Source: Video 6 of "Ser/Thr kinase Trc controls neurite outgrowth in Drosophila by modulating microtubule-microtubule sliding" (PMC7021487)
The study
The authors use Drosophila S2 cells and cultured neurons to ask how microtubule sliding, the transport of microtubules along each other by motor proteins, is regulated. They study the Ser/Thr kinase Tricornered (Trc) and the kinesin-6 Pavarotti (Pav), best known from cell division.

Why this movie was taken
It compares S2 cells in a sliding assay. Four panels, left to right, as labelled: control (Ctrl), Pav knockdown with double-stranded RNA (Pav RNAi), Trc overexpression (Trc OE), and both together (Pav RNAi + TrcOE). Cells express tdEOS-tagged alpha-tubulin 84b, a photoconvertible microtubule label. Before filming, 405 nm light confined to a small circle converted the tubulin in one region of each cell; the greyscale image shows the photoconverted microtubules. Cells were plated with cytochalasin D and a low dose of taxol. Spinning disk confocal, 1 frame per minute; the printed clock runs from 0 to 16 min. Scale bar 10 µm.

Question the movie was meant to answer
How does the distribution of photoconverted microtubules change over time in each cell, and does it differ between the four treatments?

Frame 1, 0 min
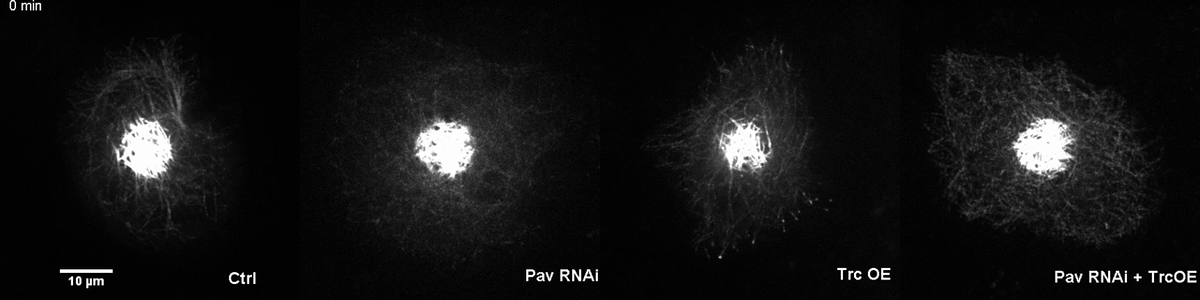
These are interphase Drosophila S2 cells, each filled with a microtubule network that motors can rearrange as well as use as tracks. In S2 cells, earlier work showed that kinesin-1 slides microtubules along one another, and that Pavarotti, a kinesin-6 that crosslinks antiparallel microtubules in the cytokinetic midzone, restrains this sliding outside division. Tricornered, an NDR-family kinase, could act through Pavarotti or independently; combining Pav knockdown with Trc overexpression tests whether the kinase needs the motor. Cytochalasin D removes actin filaments, and low taxol damps polymer turnover, so converted segments leaving their starting region should mostly report transport rather than regrowth from recycled tubulin.

At time zero, all four cells hold their converted microtubules in a compact patch about 10 µm across. Its ragged edge, with filament ends projecting and small gaps in the Pav RNAi close-up, shows that the label sits in dense polymer that has not yet dispersed. Fainter filaments already reach the periphery in every cell, clearest in Trc OE and the double treatment; these probably reflect low-level conversion or converted subunits built into other microtubules, so they cannot count as sliding. The test is whether bright segments now move outward from the patch.

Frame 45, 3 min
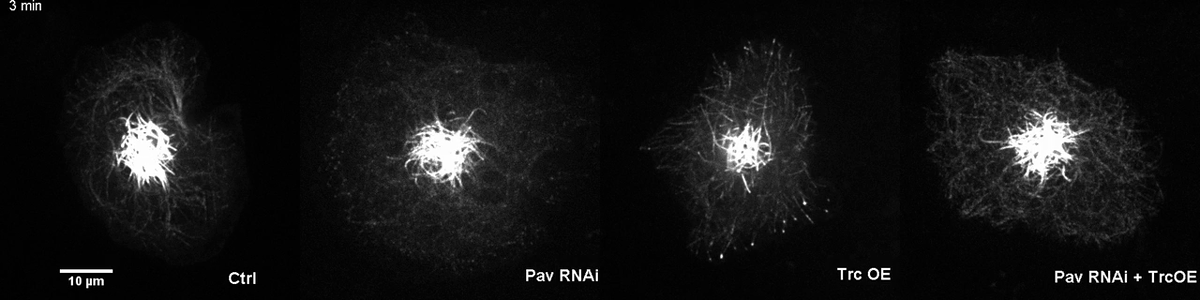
Motors have begun to pull converted microtubules out of the patch, most clearly in the two Pav-depleted cells. In Pav RNAi, short projections at 1 min lengthen by 3 min into bent filaments reaching up to about 5 µm beyond the original edge, while gaps and a loop open inside the patch. Bright lattice outside the converted zone fits sliding, since new growth would draw on diluted tubulin and look dimmer. The bending suggests filaments pushed along their length against resistance, probably by kinesin-1. The double-treatment patch also becomes spiky, so Trc overexpression has not blocked this early movement without Pav.

The control changes less, with only short projections. Trc OE keeps a compact core, but a few bright segments emerge, so sliding is not absent. Its peripheral tips and scattered segments also brighten, probably partly from converted subunits adding at growing ends, which complicates judging long-range transport there. With one cell per condition, any ranking is provisional.

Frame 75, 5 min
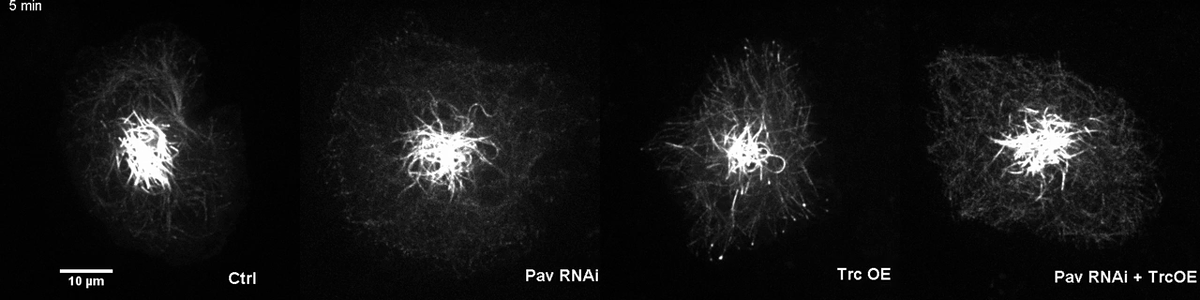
Microtubule transport continues, and the two Pav-depleted patches loosen furthest. In Pav RNAi, filaments on the upper side of the patch lengthen and curl, one into a hook, as gaps widen. In the double treatment, a bright segment about 3 µm long lies clear of the patch at 4 min. A buckled loop at the patch edge is gone by 5 min, perhaps straightened or out of focus, and the patch has become looser and more drawn out sideways. Whole segments moving within a minute favour motor-driven transport over regrowth, and Trc excess still does not prevent it when Pav is depleted.

Sliding force also persists in Trc OE. Below its small core, a bright segment 4–5 µm long lies clear of the patch by 5 min, its leading end 3–4 µm farther out than the nearest tip at 4 min; if that is the same filament, it ran out within a minute. Another filament bows out by 4 min and curls into a nearly closed loop, 3–4 µm across, by 5 min, probably because its leading end is held while motors push from behind. The control only opens slightly, so this pair of cells does not yet show Trc suppressing sliding below control.

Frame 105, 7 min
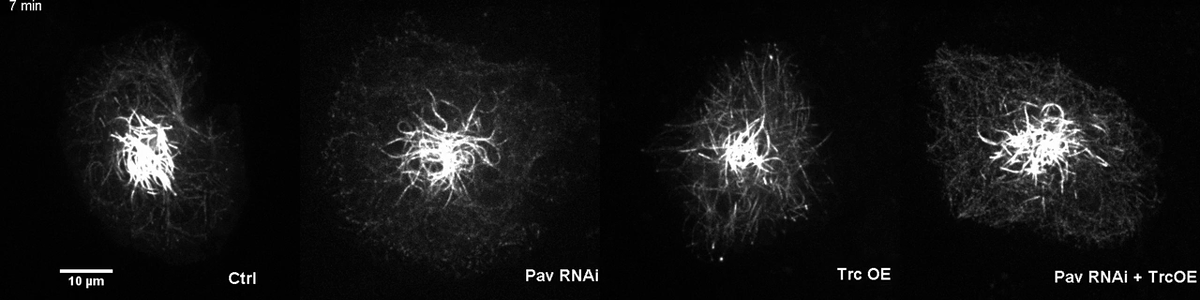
Sliding now breaks up the double-treatment patch most visibly. Its solid core opens into a mesh with dark gaps, and bright filaments splay out on all sides. A small loop at the edge at 6 min expands into an arch about 4 µm across by 7 min, while a filament on the opposite flank from the bright outlying segments bends into a hook. This fits motors feeding lattice outward against a held or crowded end. With Pav depleted, excess Trc still fails to hold microtubules in place, as expected if the kinase needs Pav, although knockdown may be incomplete.

Pav RNAi continues the same process, its curved filaments lengthening as the core thins. In Trc OE, the curled filament has lost its loop by 6 min, perhaps released or out of focus, and a few filaments extend from a core that remains compact. The control loosens slightly at its edges but keeps most polymer in place, so restraint still dominates there.

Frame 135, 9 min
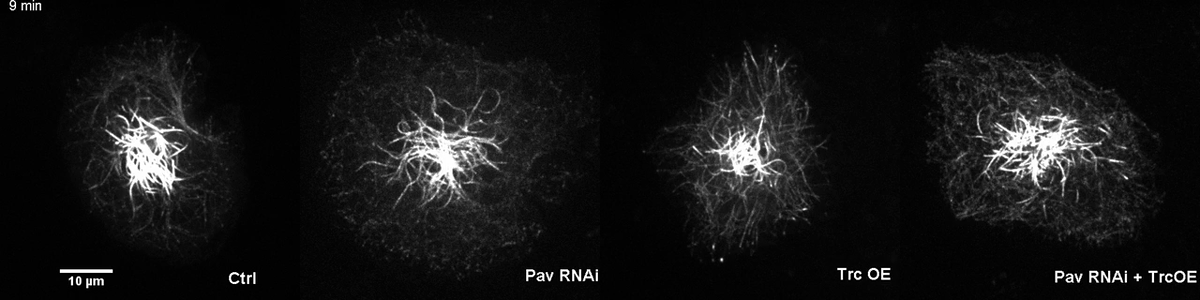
Microtubule sliding continues to take apart the double-treatment patch, which now spreads as a loose mesh about 20 µm wide along the cell, with separate short segments around it. Its arch, still about 4 µm across at 8 min, is gone by 9 min, so the held end was probably released, though the filament may have left focus. A bright segment 3–4 µm long now lies about 5–6 µm beyond the patch, toward the nearest cell edge, where none was visible at 8 min. Its brightness suggests transported lattice, although one-minute sampling hides its path.

In Pav RNAi, motors still feed filaments outward: one hook curls almost into a closed loop by 9 min, and another filament extends on the opposite flank. Part of the core stays dense, so dispersal is uneven even with Pav depleted.

Trc OE keeps its bright polymer in a small core, yet a loop buckles out again on its right flank at 8–9 min and a bright segment now lies clear of it on the left. The control patch is stretching, to about 13 µm along its longer direction, with roughly a third of its bright polymer now outside the starting zone against two-fifths to a half in the Pav-depleted cells. Control sliding is therefore slower rather than absent, and excess Trc shows no clear reduction below it.

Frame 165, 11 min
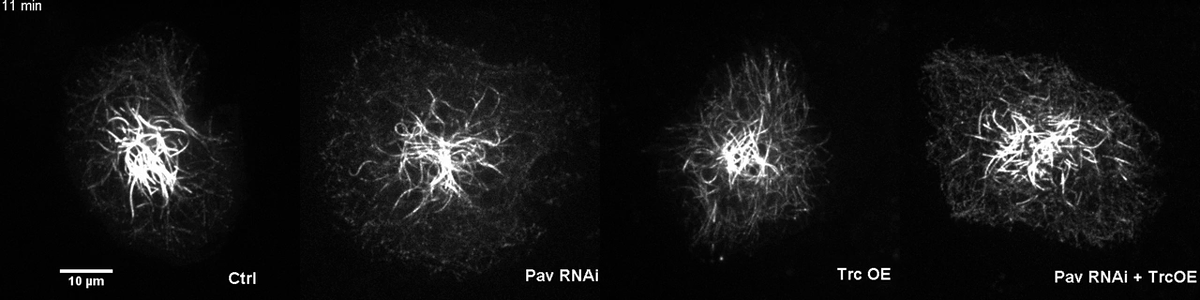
Motors keep dispersing converted microtubules in the Pav-depleted cells, with individual filaments moving in bursts. In Pav RNAi, a filament that still appeared joined to the patch at 9 min lies free by 10 min as an S-shaped segment, about 2 µm farther out, and barely moves by 11 min. Such a step of a whole segment points to transport, with its bends suggesting push against resistance. One hook has closed into a small ring, while another has opened out, probably as its end came free.

In the double treatment, the patch separates into looser clusters with widening gaps. A straight filament at its flank curves and reaches farther toward the cell edge by 10 min, then holds. The bright outlying segments stay almost still for two minutes, so they are parked, perhaps held by crosslinks or out of motor reach.

Trc OE also exports a piece: the free segment left of its core steps 2–3 µm farther and turns by 10 min, then slows. Its core changes little. In the control, a filament at the lower edge brightens and stands out about 4 µm beyond its neighbours by 10 min, while other edge filaments curve more. Whole segments therefore slide in all four cells; what differs is how much of the patch leaves.

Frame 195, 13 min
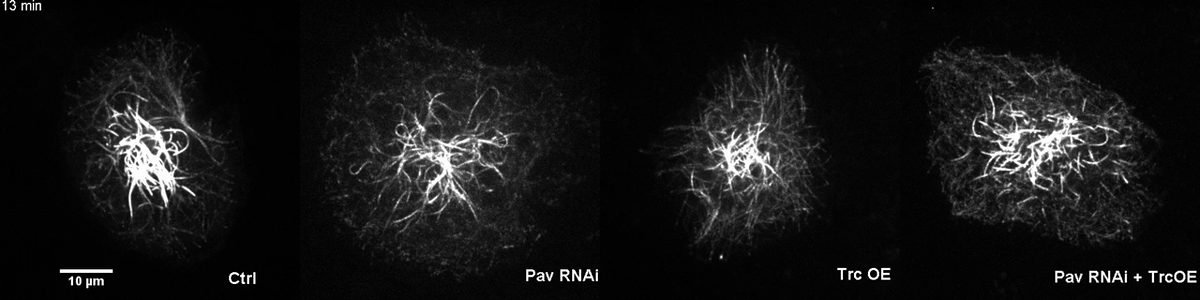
Microtubules are still being slid outward in Pav RNAi, now mostly as a splaying of bundles rather than release of separate pieces. On the lower side of the core, a bundle opens into separate filaments; one becomes a straight spoke reaching about 2–3 µm farther by 13 min, mostly within the first minute. A neighbouring filament advances more slowly. On another flank, a hooked end curls into a nearly closed loop, probably because motors keep pushing lattice toward an obstructed tip. The dense core shrinks as these filaments spread.

The double treatment keeps dispersing at about its earlier pace. Its clusters separate further, a flank filament bends more strongly, and the mesh reaches about 24 µm along the cell by 13 min, with roughly half of the starting zone now cleared of bright polymer.

Trc OE's core thins a little more into a small mesh, while its brightest filaments stay central. The control also releases polymer: a bright segment about 3 µm long lies free beside the lower part of its core by 12–13 min, and one edge filament closes into a loop about 5 µm across. Nearly half of its bright polymer now lies outside the starting zone, so the control network is dispersing, only more slowly than the Pav-depleted ones.

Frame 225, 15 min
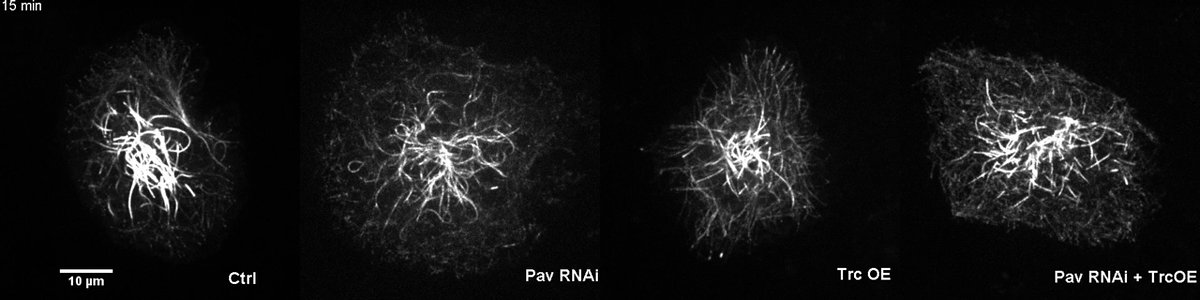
Single microtubules still make long runs in the double treatment even though the mesh as a whole widens more slowly than before. A bright filament on its upper flank moves about 2–3 µm toward the cell edge over two minutes, at a similar pace in each, keeping much of its length and brightness. That fits lengthwise transport, probably by kinesin-1, better than tip growth. A deep hook on the right flank opens into a shallow arc and a curved neighbour straightens, probably elastic lattice relaxing as a held end slips.

In Pav RNAi, the far-left hook closes into a ring by 14 min and stays put, while a lower filament curls: motors still push, but less of that force becomes outward travel.

Trc OE makes one of the longest steps seen: a filament at the lower right of its core reaches about 5–6 µm farther within a minute, by 14 min, then bows while its tip stays near the same place, as if the end had been caught. Its core rearranges into a swirl. The control keeps its edge arch, about 5 µm across, almost unchanged while the patch lengthens slightly. Neither cell is static, and this pair still does not clearly show Trc lowering sliding below control.

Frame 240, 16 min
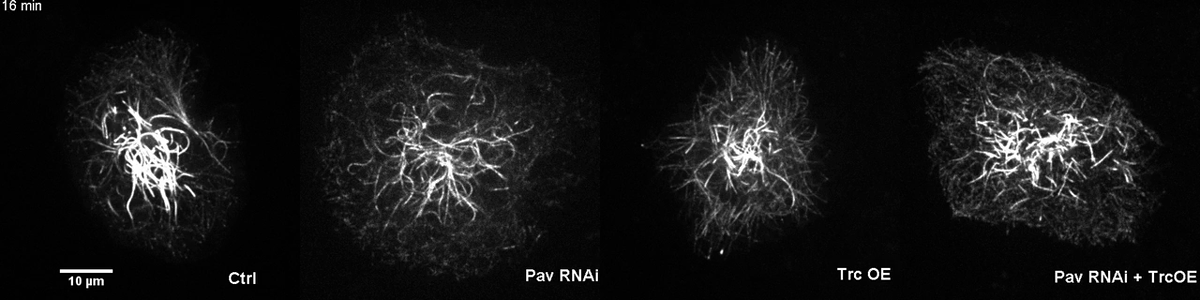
Motors are still reshaping the Trc OE network in the last minute, without emptying its core further. The swirl breaks into a coarser mesh, a loop opens on its upper side, and bright segments on the upper left reorient into an angular arrangement. A bright segment about 5 µm long now lies toward the left cell edge. Transport could explain it, but its path was not captured. The long filament toward the lower right keeps its tip in place, so it seems parked, perhaps by crosslinks or an obstructed end.

The control, Pav RNAi and double treatment change only locally. Over the movie, both Pav-depleted cells scatter their converted microtubules most widely, with about two-thirds of the bright polymer now outside the starting zone. The figure is about half in the control and slightly less in Trc OE, whose brightest filaments stay closest to the centre. Dispersal despite Trc overexpression fits Tricornered needing Pavarotti to restrain sliding. Since about 9 min the control has kept losing its brightest polymer outward while Trc OE has lost little more, which hints at extra restraint. However, Trc OE began with a smaller patch and has thinned by a similar fraction, so one cell per condition cannot settle that comparison.

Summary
Interphase S2 cells hold microtubules in a network that motors can rearrange. Earlier work assigns the pushing to kinesin-1 (PMC4739764) and a brake to Pavarotti; the movie shows the movement, not the motors. At 0 min each cell holds its converted microtubules in a patch 9–11 µm across. By 3 min the Pav-depleted cells send filaments out of it. By 5–9 min Pav RNAi extends long, curling filaments, while the double treatment opens into a mesh with separate segments. Bright lattice bending and moving as whole pieces fits transport better than regrowth. Single filaments move in bursts: segments step outward, then park, and hooks close or spring open. Whole segments leave the patch in all four cells, including steps of 2–6 µm within a minute in Trc OE. By 16 min the Pav RNAi patch has about doubled in both directions, to 19 µm; the double-treatment patch reaches 25 µm along the cell but only about 16 µm across, slowing after 13 min. The control spreads more slowly but steadily, to about 15 by 18 µm, around a dense middle. Trc OE thins gradually from the first minutes, and its brightest filaments stay central.

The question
Partly answered. Converted microtubules spread in all four cells, but to different extents. At 16 min about two-thirds of the bright polymer lies outside the starting zone in Pav RNAi and in Pav RNAi + Trc OE, about half in control and slightly less in Trc OE. The 9, 13 and 16 min frames show this best. Because excess Trc does not prevent dispersal when Pav is depleted, the result fits Trc restraining sliding through Pav. Whether Trc OE falls below control is unclear: its brightest polymer spreads less after about 9 min, but its patch started smaller and thinned by a similar fraction. One cell per treatment shows no variability, and control cells in the study's other movies range from modest spreading (Videos 1 and 7) to filling a small cell (Video 3). The two Pav-depleted cells cover about 1.5 times the area of the others, which leaves more room to spread; saturated patches hide the densest polymer, and incomplete knockdown cannot be excluded.

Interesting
1. Pav RNAi produces long curls and rings, whereas the double treatment shows mainly shorter, straighter pieces from 9 min. Trc might promote breakage or shorten microtubules independently of Pav. Low confidence: filaments leave focus, and the Pav RNAi cell in Video 7 has no such rings, so cells may simply differ. Measure segment lengths and curvature in many cells, with and without severing-enzyme knockdown.

2. In Trc OE the peripheral tips and network brighten within the first 4 min, before much of the patch has left, and fewer tips stay bright after 11 min, while the core dims. Converted subunits may be adding at growing ends, so some core loss could be turnover rather than sliding. Moderate confidence for incorporation, low for any link to Trc. Image an EB1 marker, and repeat with kinesin-1 depleted: turnover should persist while sliding stops.

3. The double-treatment patch spreads mainly along the cell's longer direction. The existing network may guide sliding, or the cell's shape may simply leave more room there. Low to moderate confidence: the two axes differ by about 30 degrees. Plate cells on round and elongated micropatterns and compare spread direction with network orientation.

